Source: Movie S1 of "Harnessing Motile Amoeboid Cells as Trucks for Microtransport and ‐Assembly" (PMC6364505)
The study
The authors mix the social amoeba Dictyostelium discoideum, a crawling, substrate-adherent cell, with micrometre-sized objects of various materials and sizes, film them together, and ask how cells and objects behave, both without stimuli and under chemoattractant (cAMP) signals.

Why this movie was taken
It belongs to the first, basic series, with vegetative (fed, not starved) wild-type AX2 cells and no imposed chemoattractant gradient. Cells and polystyrene microbeads, given in the text as 15 µm in diameter for this series, are together in HL5 growth medium in a Petri dish; the caption also says the surface is a glass plate. No fluorescent marker is mentioned; the images are greyscale, single panel, and nothing in the frames is labelled. Olympus IX71 microscope, 20x magnification, one image every 20 s. The printed clock is hours:minutes, from 00:00 to 01:14. Scale bar 100 µm.

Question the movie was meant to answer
How do cells and beads each behave over time, and what, if anything, happens when a cell and a bead meet?

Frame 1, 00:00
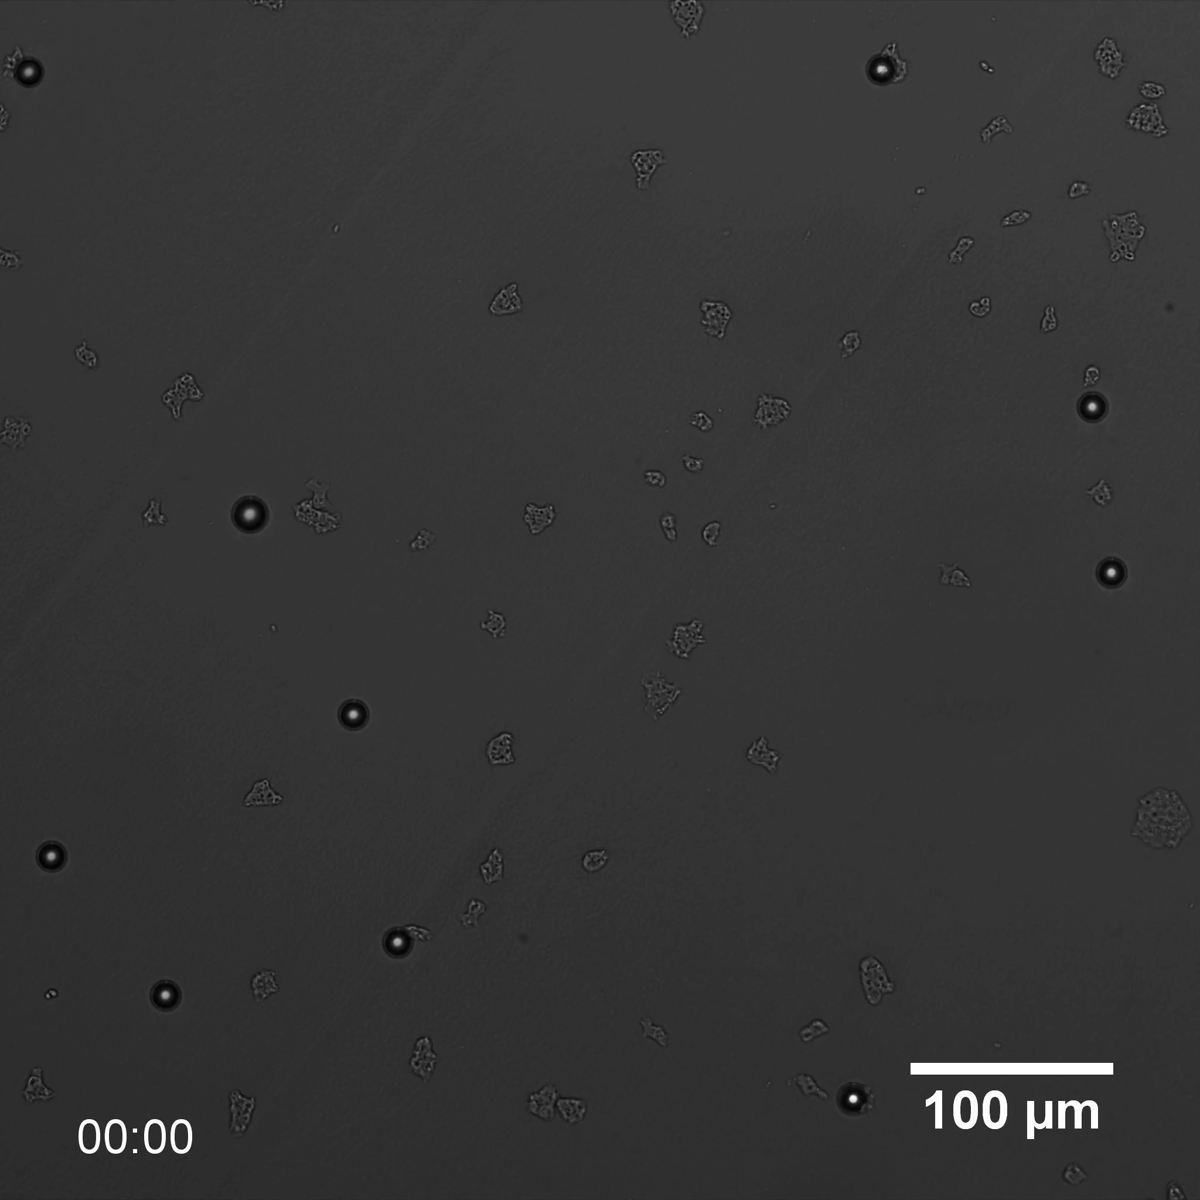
Two very different kinds of object share this dish: vegetative Dictyostelium amoebae, which move themselves, and polystyrene beads, which cannot. From other work, each cell crawls by pushing out actin-rich pseudopods, gripping the substrate with weak, non-specific adhesions and retracting its rear through myosin II contraction. In HL5 the cells also drink medium by macropinocytosis. With no gradient imposed, they should wander without a shared direction. A 15 µm bead rests on the bottom under its own weight and diffuses very little, so any long, sustained displacement would need an outside force, either from a cell or from flow. The test is whether meeting a cell changes that, through adhesion, pushing, pulling or attempted engulfment. A bead as wide as many of these cells is probably too large to swallow.

At the start, the cells are spread and sparse, with angular, lobed outlines pointing in different directions, as expected of unpolarised vegetative cells. Their granular interiors probably include macropinosomes and contractile vacuoles. Their sizes vary widely, and the broadest, about 30 µm across, may be multinucleate, as is common in axenic AX2 cultures. Of about ten beads, several stand alone, while four or so already have a cell against their edge. A still image cannot tell attachment from chance contact.

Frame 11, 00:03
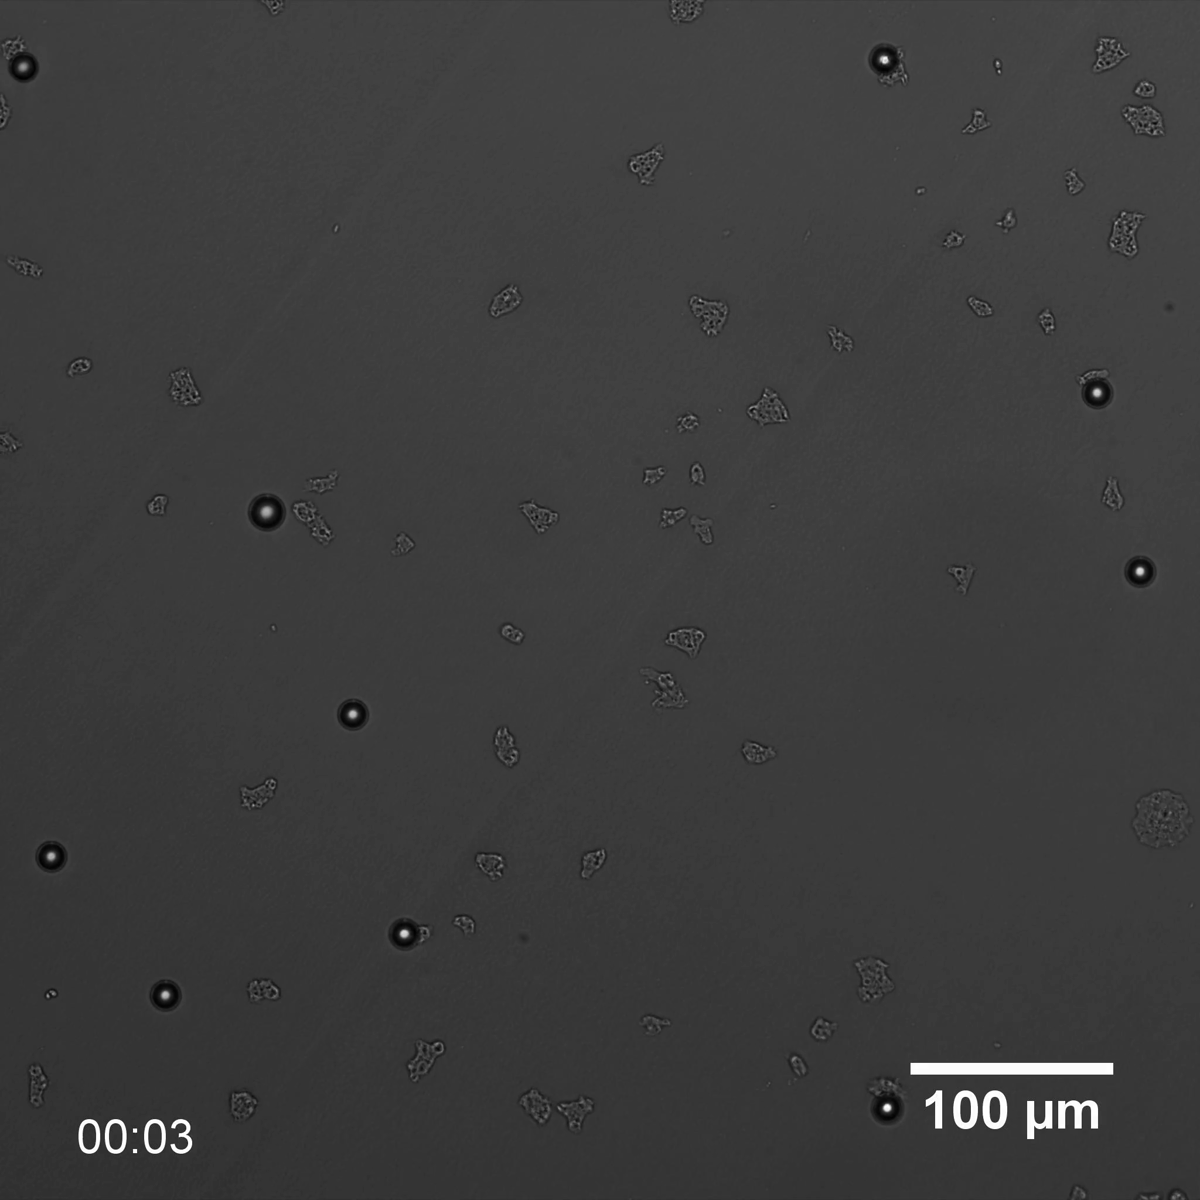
The amoebae are already moving beads. The clearest encounter is on the upper right, where a bead with a cell just beside it is drawn about 8 µm onto that cell in one quick step while the cell hardly changes place; this suggests pulling through adhesion rather than pushing, probably powered by actin and myosin. The bead near the bottom edge travels about 18 µm in three minutes, roughly 5 µm/min, as its cell shifts from its side to above it.

Two beads with no cell in contact also move, and both go the same way: the bead below the upper-right one glides about 14 µm to the right at a steady 4 µm/min, and the largest bead slides about 8 µm to the right in the first two minutes, then stops close to a cell group. A shared, straight direction without a carrier points to slow flow or a slightly tilted dish rather than to cells, and that drift may also help the bottom bead along. The three lone beads in the lower left do not move, but they may simply be stuck to the bottom, so they do not rule drift out.

Free cells keep changing lobes in different directions, mostly with short displacements, consistent with unguided wandering, while the giant cell stays put.

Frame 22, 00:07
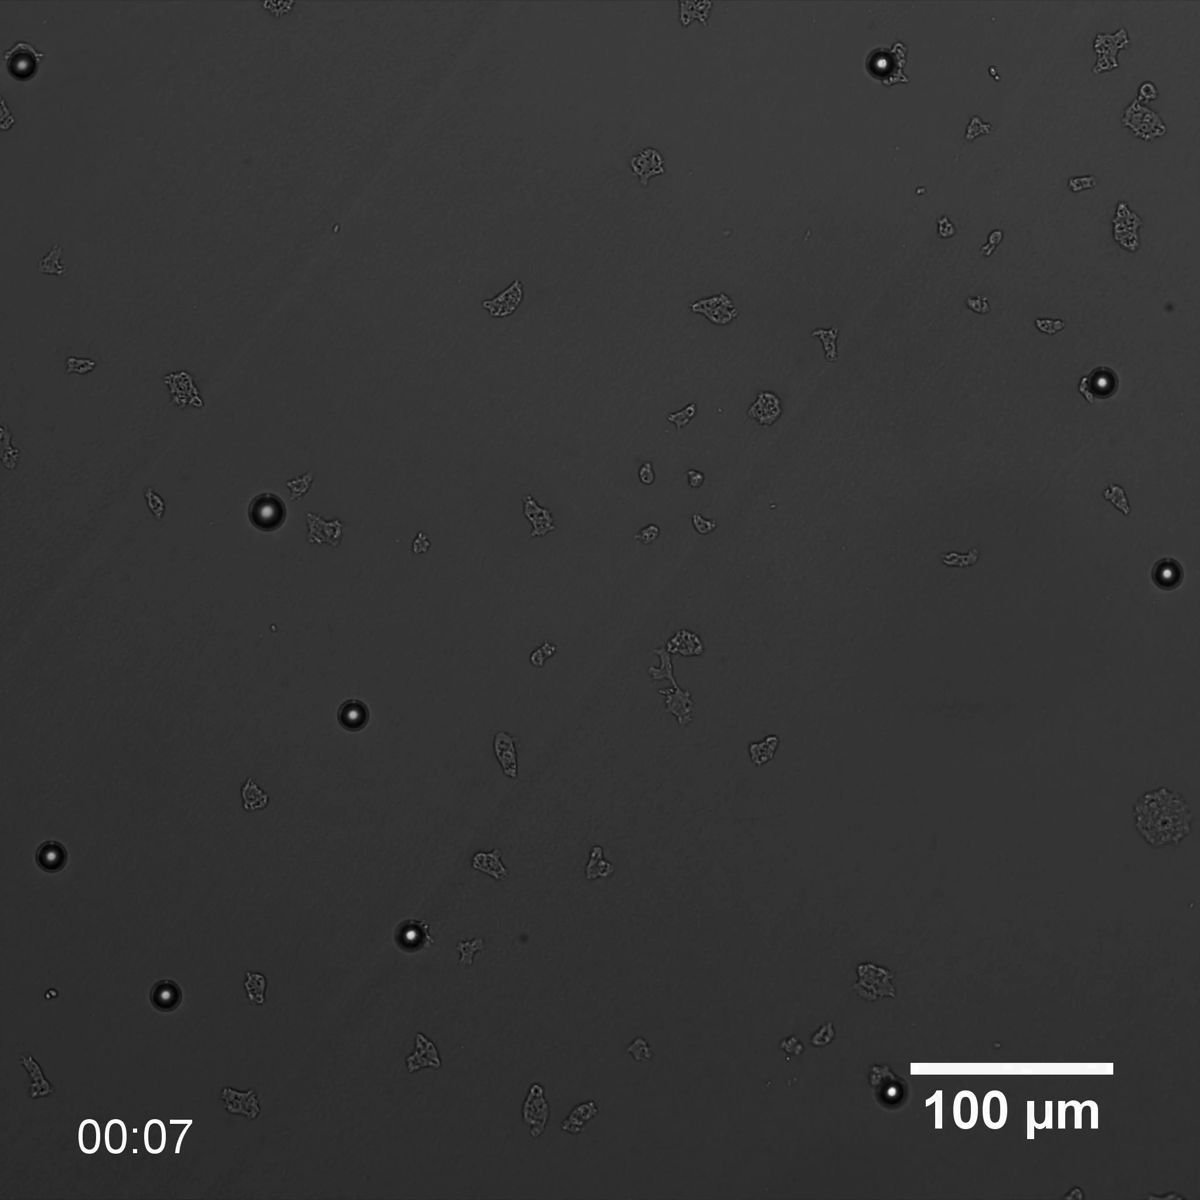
The amoebae keep hauling beads, and the clearest case now looks like towing. The cell near the bottom edge crawls ahead while its bead trails about 8 µm in the same direction, mostly in the second half of the interval, so adhesion must hold under tension. On the right, another cell swings from above its bead to the lower left as the bead shifts about 5 µm the opposite way. Contact can therefore slide or re-form around the bead, probably through the same non-specific adhesion used on the substrate. No bead is engulfed.

The bead below it, with no visible cell, glides a further 13 µm to the right at the same steady 4 µm/min, then stops dead a little after 00:06. Constant speed, a straight path and an abrupt stop look more like passive drift ending when the bead sticks to the bottom than like a crawling cell, which would stall and turn. The largest bead has stopped although amoebae remain close, so proximity alone does not move it. The three lone beads stay still.

In the central group, a cell body that had one outline minutes earlier has drawn out into two lobes joined by a narrow neck, so traction-driven fission is more likely than two cells separating.

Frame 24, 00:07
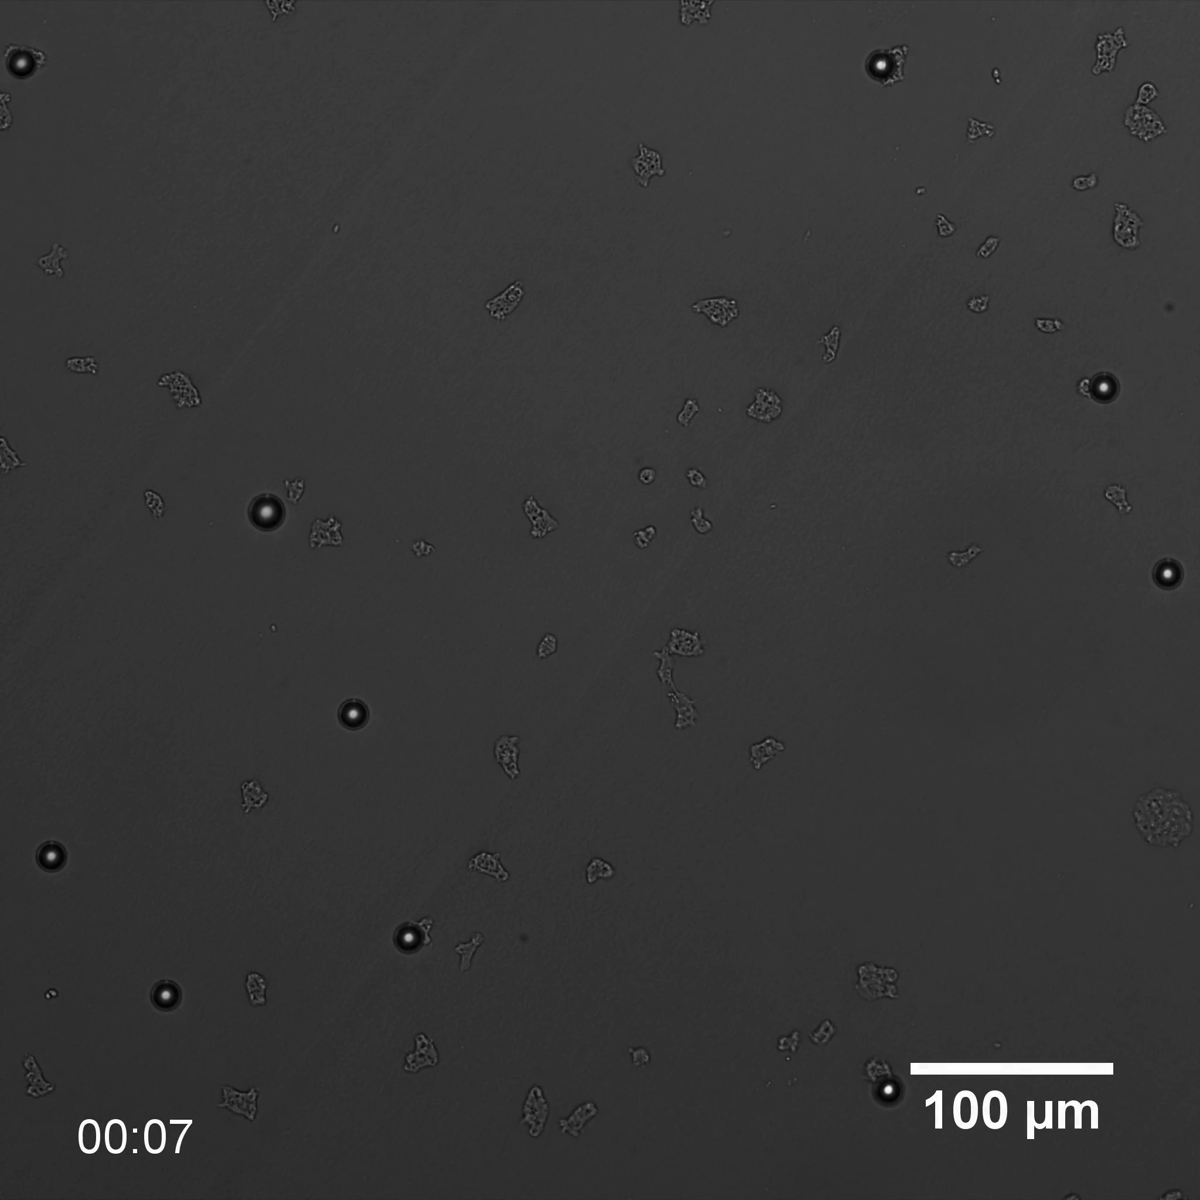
Over these 40 s the amoebae keep working their beads in small steps, and only cell-associated beads shift. The bead near the bottom edge moves another 2 µm up and toward its cell, so the tow continues. Two others move about 1 to 2 µm differently: the bead on the right edges away as its cell gathers into a compact body beside it, and the lower-centre bead shifts one way while its cell emerges farther on the opposite side. Cells probably change their grip, or lever the bead while reshaping, as well as towing. The three lone beads and the largest bead hold still; the right-hand bead with no visible cell also stays where it stopped, as expected if it is now stuck to the bottom.

In the central group, the lower lobe creeps a few micrometres outward and the neck stretches but holds, as expected if opposing traction is pulling the lobes apart; separation of two cells remains possible.

Free cells rebuild protrusions within this interval, some changing outline without advancing much.

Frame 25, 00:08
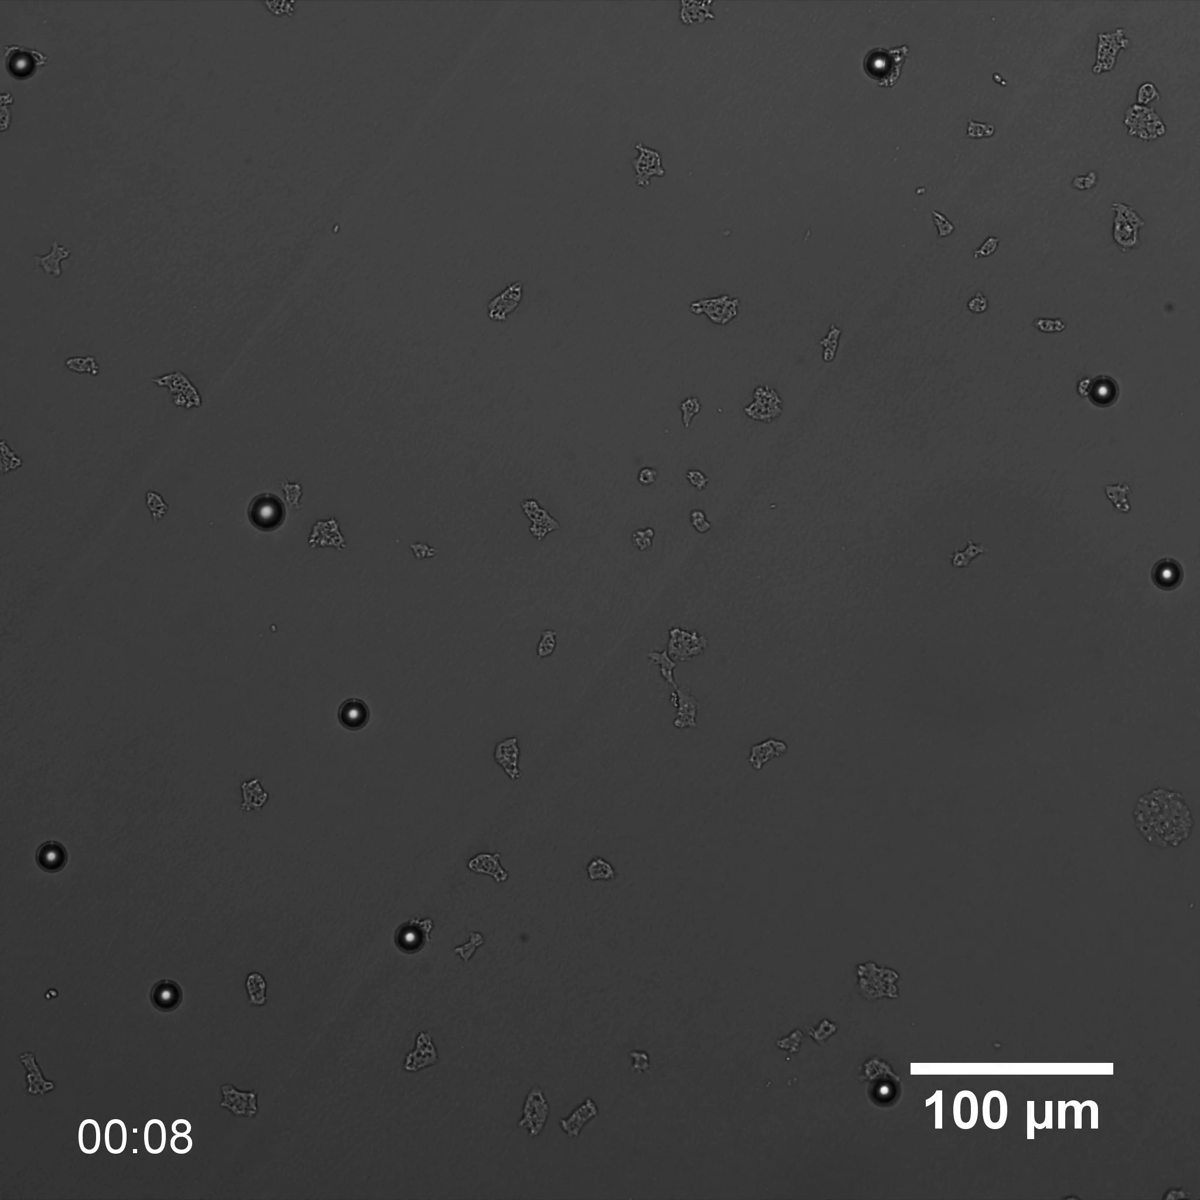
The amoebae mostly reshape in place over this short interval, and that alone is enough to nudge attached beads. Near the bottom edge, the bead shifts about 2 µm sideways while its cell body hardly advances and its margin spreads along the bead's upper side. This looks less like towing than like a bead rolling or swinging on a changing contact, though the two frames cannot show rotation. The right-hand bead also moves about 2 µm along the flank of its compact, nearly stationary cell, so adhesion probably holds while local protrusion or contraction turns the pair. The lower-centre bead barely moves although its cell changes shape, so a cell's activity does not always transmit useful force.

In the central group, the middle lobe sends a new protrusion away from its neighbour. The lower lobe no longer creeps outward and the thin neck persists, leaving fission or separation unresolved.

The lone beads remain still, as does the right-hand bead without a visible cell.

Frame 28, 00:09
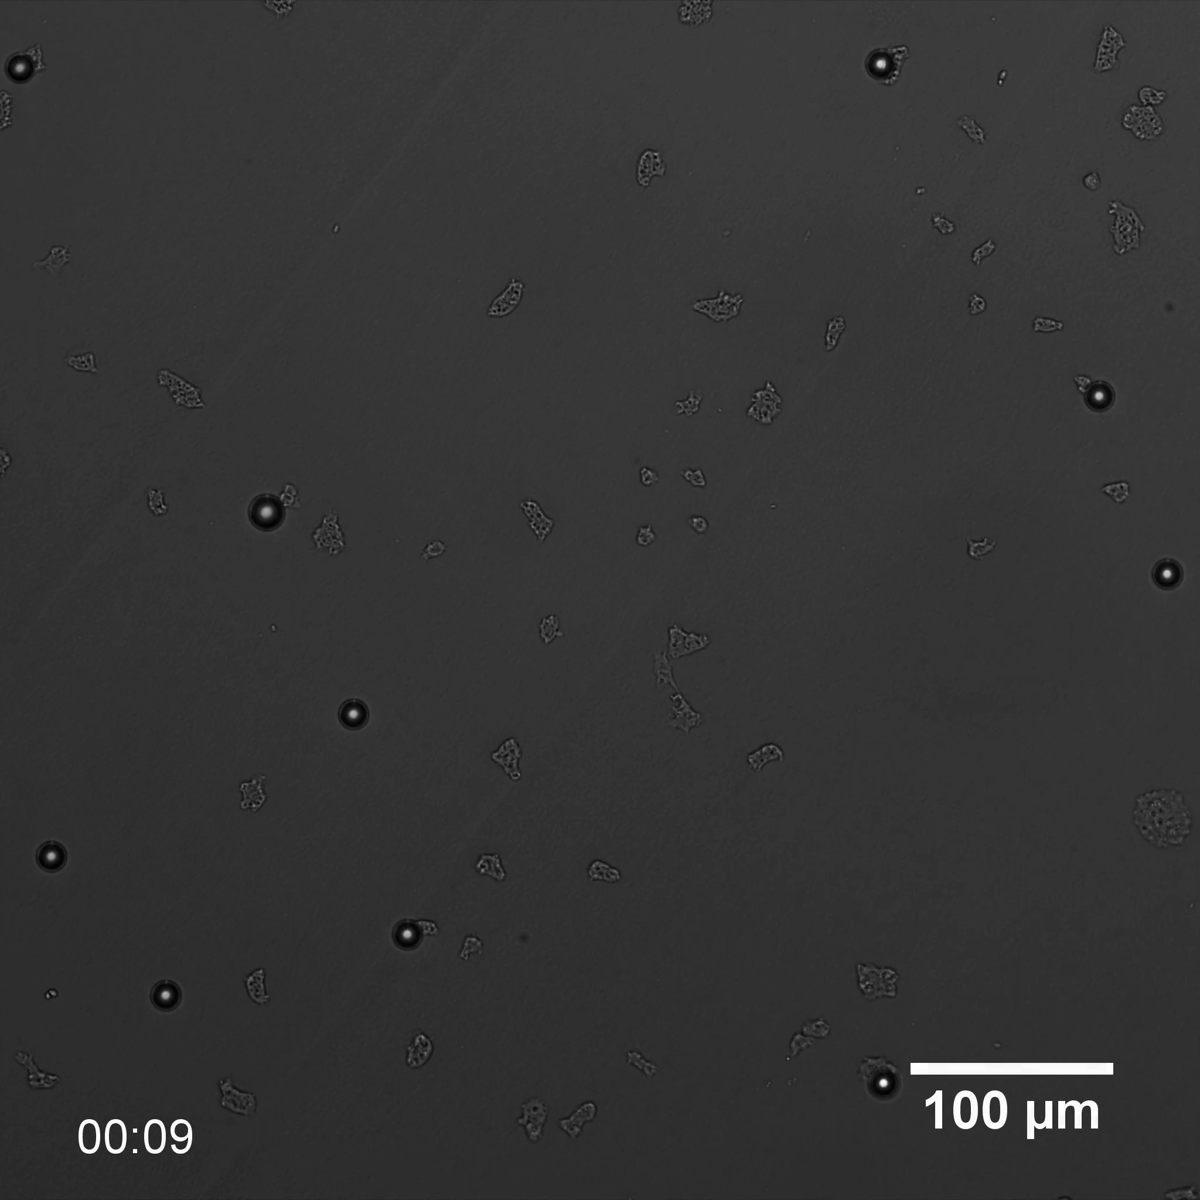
The amoebae holding beads now move them in different ways. Near the bottom edge, the cell body stays almost fixed while its bead comes steadily about 4 µm inward, partly under the cell margin. This is pulling rather than towing, probably by adhesive membrane retracted by actin and myosin, or spread further over the bead. The right-hand bead slips about 3 µm around its cell, mostly late in the minute, as the cell extends a small protrusion on the opposite side. The lower-centre bead shifts about 2 µm away from its cell, which stretches out the other way, so reaction force or rolling is plausible there. A small cell now abuts the largest bead, which has not yet moved, so any pull takes time to follow contact. The unaccompanied beads hold still.

In the central group, the neck thins to a fine strand as the lower lobe edges away, still unbroken. Some free cells crawl 6 to 8 µm, in different directions; two near the bottom converge until they nearly touch.

